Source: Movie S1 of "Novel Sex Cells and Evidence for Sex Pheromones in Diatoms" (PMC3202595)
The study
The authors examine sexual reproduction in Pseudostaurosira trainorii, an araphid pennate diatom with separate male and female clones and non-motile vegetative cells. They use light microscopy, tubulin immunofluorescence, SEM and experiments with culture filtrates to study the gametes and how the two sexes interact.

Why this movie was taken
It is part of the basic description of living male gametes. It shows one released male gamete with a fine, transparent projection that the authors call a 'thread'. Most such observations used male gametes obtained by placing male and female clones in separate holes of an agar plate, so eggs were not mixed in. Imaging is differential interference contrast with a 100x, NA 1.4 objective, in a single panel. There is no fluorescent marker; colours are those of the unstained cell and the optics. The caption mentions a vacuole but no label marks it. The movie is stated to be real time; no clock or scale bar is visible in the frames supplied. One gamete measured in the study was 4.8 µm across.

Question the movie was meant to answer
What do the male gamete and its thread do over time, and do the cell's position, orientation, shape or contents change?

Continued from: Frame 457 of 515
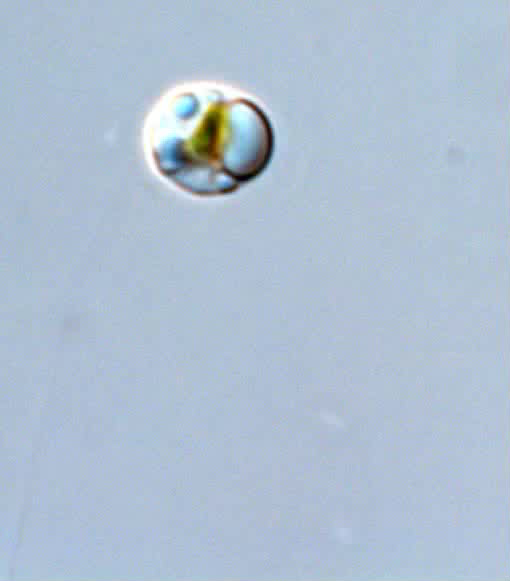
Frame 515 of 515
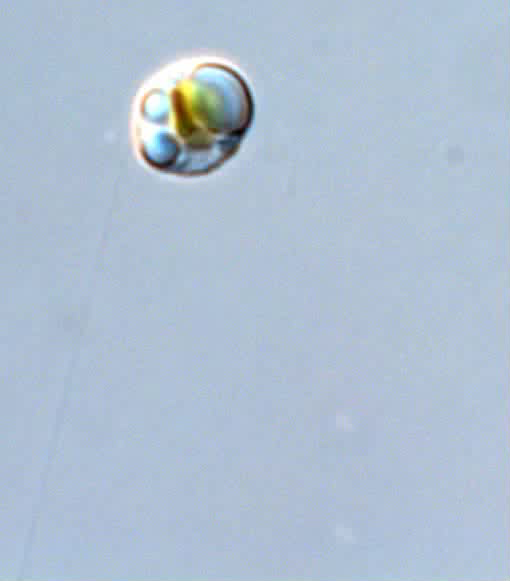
The gamete's glide dies out and its rotation reverses. It advances about 0.2 cell length away from the outer thread, mostly in the first half, then stalls and slips back so slightly that Brownian motion could account for it. Vacuole, plastid and both large inclusions turn together about 30° anticlockwise, the first lasting turn against the earlier sense, so the rotation is not fixed to one direction. That is somewhat large for Brownian rotation over roughly two seconds. The plastid also spreads over the vacuole, again fitting a roll.

The refocused thread runs straight for over three cell lengths and appears to meet the inclusion-bearing flank off-centre, though a faint gap still hides the attachment. Drag or restraint there would favour this anticlockwise turn, whereas pushing would favour the opposite, so a trailing or tethering thread now looks more likely, at least here.

On the flank away from the thread, a second, much finer and shorter projection becomes visible and flicks about, changing shape every few frames while the body is nearly still. It reaches roughly a third of a cell length from the margin. Its motion is therefore not just the cell's own turning, though Brownian bending could account for it. Another gamete filmed in this study shows similar fine projections.

Across the movie the gamete spins, moves both ways along the thread and pauses, with no clear lasting change in its contents. What drives it remains unseen.

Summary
A naked male gamete without visible flagella bears one long, flexible thread, and moves in bouts rather than continuously. Frames are the only clock; 515 span perhaps 17 seconds at ordinary video rate. The gamete turns almost in place, clockwise as viewed, through frames 1–91, then stops turning during frames 91–147. After a quiet phase of slow rolling, it spins and travels thread first from late in frames 213–271 to about frame 325. During frames 325–363 it keeps spinning but moves largely across the thread. From frames 363 to 383 it turns unevenly and slips back, then glides with the thread trailing from about frame 395, with little spin. By frame 515 the glide has died out and the contents have turned about 30° anticlockwise. Viscosity stops so small a cell almost at once, so sustained motion needs continuing force. In a related araphid diatom, Tabularia, non-flagellated male gametes spin, shuffle and jump as pseudopodia extend and retract [PMC4081721]. Here the thread probably transmits or resists force, but its far end, insertion and motor remain unseen; local flow cannot be fully excluded.

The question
The movie answers this partly. Position and orientation clearly change: frames 1, 315 and 515 show the gamete moving one way and then back past its starting level, and frames 17–91 and 287–363 show repeated turns. The thread persists, bends, tilts and changes its visible length, and beads move along it in both directions (frames 1–147), but focus and the field edge prevent any measurement of true lengthening or shortening. Much finer, short projections also appear on the flank away from the thread, faintly around frames 160–230 and clearly moving in frames 480–515. The outline alternates between elongated and nearly round (frames 1, 147, 383), mostly explained by tilt, although small peaks at the thread base and a nub on the margin (frames 218–275) suggest a soft surface. Vacuole, plastid and inclusions change aspect together, with no clear lasting remodelling. The movie does not show whether the thread drives the movement.

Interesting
First, beads move along the thread. One drifts slightly inward, reverses near frame 25 and runs out of the field. A second emerges beside the cell near frame 78, travels outward at perhaps 4–7 µm/s with another bead ahead of it, and stalls after about frame 160. The early reversal comes while the spin keeps one direction, so winding by the spin alone cannot explain it. The beads could be motor-driven cargo, or fixed markers on a thread that slides or lengthens. I am confident they move, but not why. Kymographs with the tip in view, membrane-bound beads and microtubule inhibitors would separate these.

Second, rotation and travel separate: the gamete spins with little travel (frames 17–91), travels thread first while spinning (271–325), and glides thread trailing with little spin (401–457). Thread activity or distal anchorage may vary. I am confident of the separation but unsure of its cause. Tracer particles would test flow, and cutting the thread by laser would test its role.

Third, the contents repeatedly turn past the visible thread base (frames 77–91, 287–315). The attachment may slip around the cortex, a fixed insertion may lie near a tilted rotation axis, or the thread may wind onto the margin. Another gamete filmed in this study does wind its thread on while turning clockwise, which would suit the thread-first phase, but outward-moving beads argue against simple winding in frames 25–147. My confidence in any one is low. Fast three-dimensional imaging of a membrane dye, with tubulin labelled, would decide.

